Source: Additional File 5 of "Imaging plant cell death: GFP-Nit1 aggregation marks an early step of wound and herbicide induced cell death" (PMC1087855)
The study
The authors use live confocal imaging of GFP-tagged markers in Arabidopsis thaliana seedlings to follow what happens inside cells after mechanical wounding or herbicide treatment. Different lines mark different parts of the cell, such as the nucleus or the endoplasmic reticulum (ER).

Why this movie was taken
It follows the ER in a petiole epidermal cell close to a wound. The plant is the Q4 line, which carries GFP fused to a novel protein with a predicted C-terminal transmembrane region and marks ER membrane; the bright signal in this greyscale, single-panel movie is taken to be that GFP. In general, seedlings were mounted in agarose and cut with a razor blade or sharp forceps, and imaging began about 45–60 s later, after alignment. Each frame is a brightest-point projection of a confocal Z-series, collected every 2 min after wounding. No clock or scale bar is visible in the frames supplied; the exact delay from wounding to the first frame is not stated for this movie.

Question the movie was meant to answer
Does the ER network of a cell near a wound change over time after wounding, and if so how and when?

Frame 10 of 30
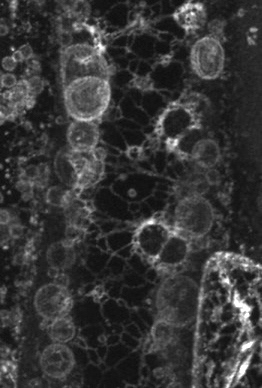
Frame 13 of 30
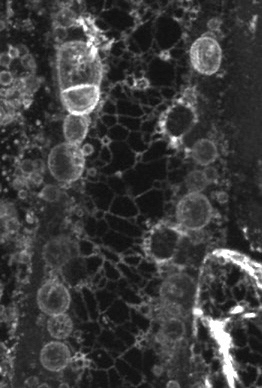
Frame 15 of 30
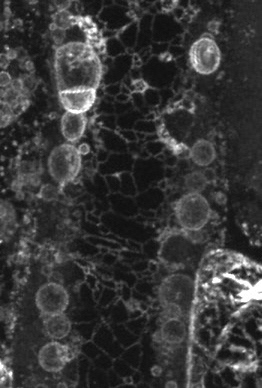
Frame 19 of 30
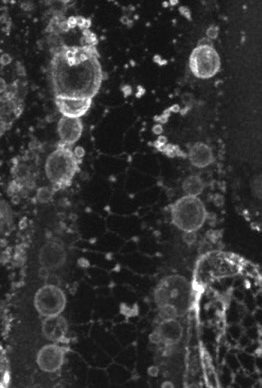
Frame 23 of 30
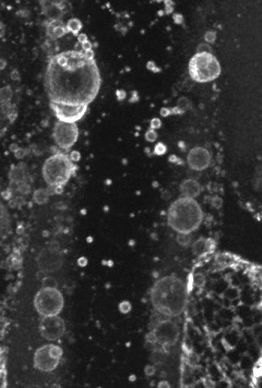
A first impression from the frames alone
A rebuilt ER net beads near its junctions and breaks in place after about half an hour. Seen: the net regrows by frames 10-15, still spans the cell at frame 16, beads from frame 17, and is gone by frame 22. Beads stay near former junctions, and nothing is visibly swept away. The adjacent cell keeps streaming. Known: junctions and tubules are held by fusion proteins and curvature proteins, and actin-myosin pulls tubules. Inference: the cell first regains energy and fusion capacity, then crosses a second failure point. A two-step course differs from simple progressive wound damage. Candidates are failed fusion, a late calcium rise, ATP loss or altered membrane tension.

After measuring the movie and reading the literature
Dying plant cell's ER net breaks into beads
In one wounded plant cell the fine membrane net keeps rearranging for about half an hour and then, within about ten to fifteen minutes, breaks into separate beads close to where it lay, an event the original paper already reports and pictures.

What the claim lacks comes first. This is one wounded cell. No second wounded ER movie exists, no unwounded cell was imaged for as long, and nothing reads calcium, ATP, actin, fusion or viability. Two parts of the first reader's finding did not hold. The net was not rebuilt: a polygonal net is already there by frames 3-7. And beads are not shown to favour junctions: pooled over 20 beads, median distances give p=0.17-0.73, though the mean is short on frames 17 and 18 (p=0.007, 0.046) and not on 16 or 19.

What is there is a late, fast breakup. Between frames 16 and 22, about 30 to 42 minutes on the movie's own clock, tubule density drops two- to six-fold in three of three windows of the cell and enclosed meshes nearly vanish; the lowest window finishes about frame 24. In the one window budgeted, signal falls 17 per cent while the bead share rises from 0.05 to 0.32, and 11 beads lie on the earlier net more closely than chance. That speaks against focus loss or wholesale sweeping, although bead positions settle only by about frame 20 and one pair moved and merged.

Before the breakup, tubules appear in gaps that were already dark, so the early change is not only unmasking; but sliding tubules would score the same, and births clearly exceed losses only in the upper window. At the breakup new ridges become about 7-, 7- and 1.5-fold rarer while loss rises 1.3- to 1.8-fold. This hints that supply of tubules stops, but arrest of movement fits equally well.

One neighbouring cell keeps changing throughout, so the failure is local, which does not exclude extra light sensitivity in a wounded cell. In the same marker line under herbicide, motion stops without isolated beads, though contrast falls and tissue and insult differ.

The paper already reports this. Its text describes rapid degeneration of the still-intact net into vesicles; Figure 5 pictures this cell from 28 to 46 minutes; Figure 10E makes late loss of the net its own step. Figures 3, 4, 7 and 8 add no second case. The nearest outside parallel is ER boluses and vesiculation in Arabidopsis senescence. Failed fusion, reticulon excess and calcium-driven fission are candidate mechanisms from animal cells, all untested here.

So the breakup is real and published; restored energy followed by a second failure point is inference. Several wounded Q4 cells at seconds per frame, with FRAP, calcium and propidium iodide, and unwounded controls under equal light, would decide it.

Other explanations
1. Focus shift or bleaching: against, signal falls only 17% in the mid window, beads brighten, large bodies stay sharp; for, 17% is unaccounted for and only one window was budgeted. 0.04.
2. Swept away or gathered by flow: against, beads lie on the earlier net (p=0.02, n=11); for, f22 beads match f18 only to 6.7 px and one pair merged. Contributes, 0.15.
3. Light damage: against, 1 neighbour in the same field keeps a changing net; S7 keeps its net. No unwounded cell or lower dose was imaged here, and a wounded cell may be more sensitive. 0.1 as sole cause.
4. Gap-filling is only unmasking in the projection: against, new ridges enter gaps that were already dark (visible f7-12); for, open fraction rises with ridge density and the low window shows no gain. 0.25 as the whole story. Sideways sliding of existing tubules remains possible, 0.35.
5. Calcium-driven ER fission: known in neurons, where ionomycin fragments ER. Compatible, untested, 0.35.
6. Fusion failure or reticulon excess: network becomes vesicles or punctae. The fall in ridge appearance fits, but reduced motion would look the same. Untested, 0.35.
7. Motion arrest alone: S7 freezes (correlation 0.30 at f2, mostly 0.82-0.96 from f7) without isolated beads; but its ridge density also falls, 0.077 to a low of 0.034, as contrast falls, some bright spots appear, and the tissue and insult differ. Weak evidence against, 0.15.

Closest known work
Nearest: PMC1087855 (opened), the source: same cell, same event, Fig. 5. Left as new: only the gap-filling before breakup and the numbers for signal and bead position, in 1 cell.
PMC3438137 (opened): Arabidopsis DMP1-eGFP; boluses in the ER and then vesiculation of the entire network in late senescence, before tonoplast breakdown. Same kind of event; trigger, timescale and marker differ.
PMC2668765 (opened): NMDA or ionomycin causes rapid ER fission in neurons, reversible if sub-lethal; so fission alone does not mean death.
PMC5021524 (opened): network lost to vesicles when atlastin is inactivated; human cells and frog extract.
PMC6876568 (opened): reticulon-driven constriction, retraction and fission into punctae.
PMC5853952, PMC7238208 (opened): plasmolysed ER becomes cisternal or sheet-like and stays attached in Hechtian structures; differs.
PMC5100027, PMC11938384 (abstracts only): SYT1 stabilises cortical ER; ER vesiculation in dying tumour cells.

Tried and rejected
Bead-to-junction test 1: drift search hit its limit at f15-17 and f27-30 and edge beads were included; its on-net nulls gave p=0.42-0.99 (rounded out to 0.49-0.99 on f15-19), i.e. against the claim; replaced by a check, then pooled in a check, still not established. Skeleton count 1 was contaminated by the lobed body; replaced by open-area windows. Largest-gap distance was too noisy to date regrowth and gives no clear support for it: in the low window mean gap distance rises f3-f16. S7 ridge counts are confounded by contrast loss. Neighbour registration may wander because its net changes so much. Ten keyword searches of open papers found no ER-net recovery followed by beading after plant wounding; that is not proof of absence.

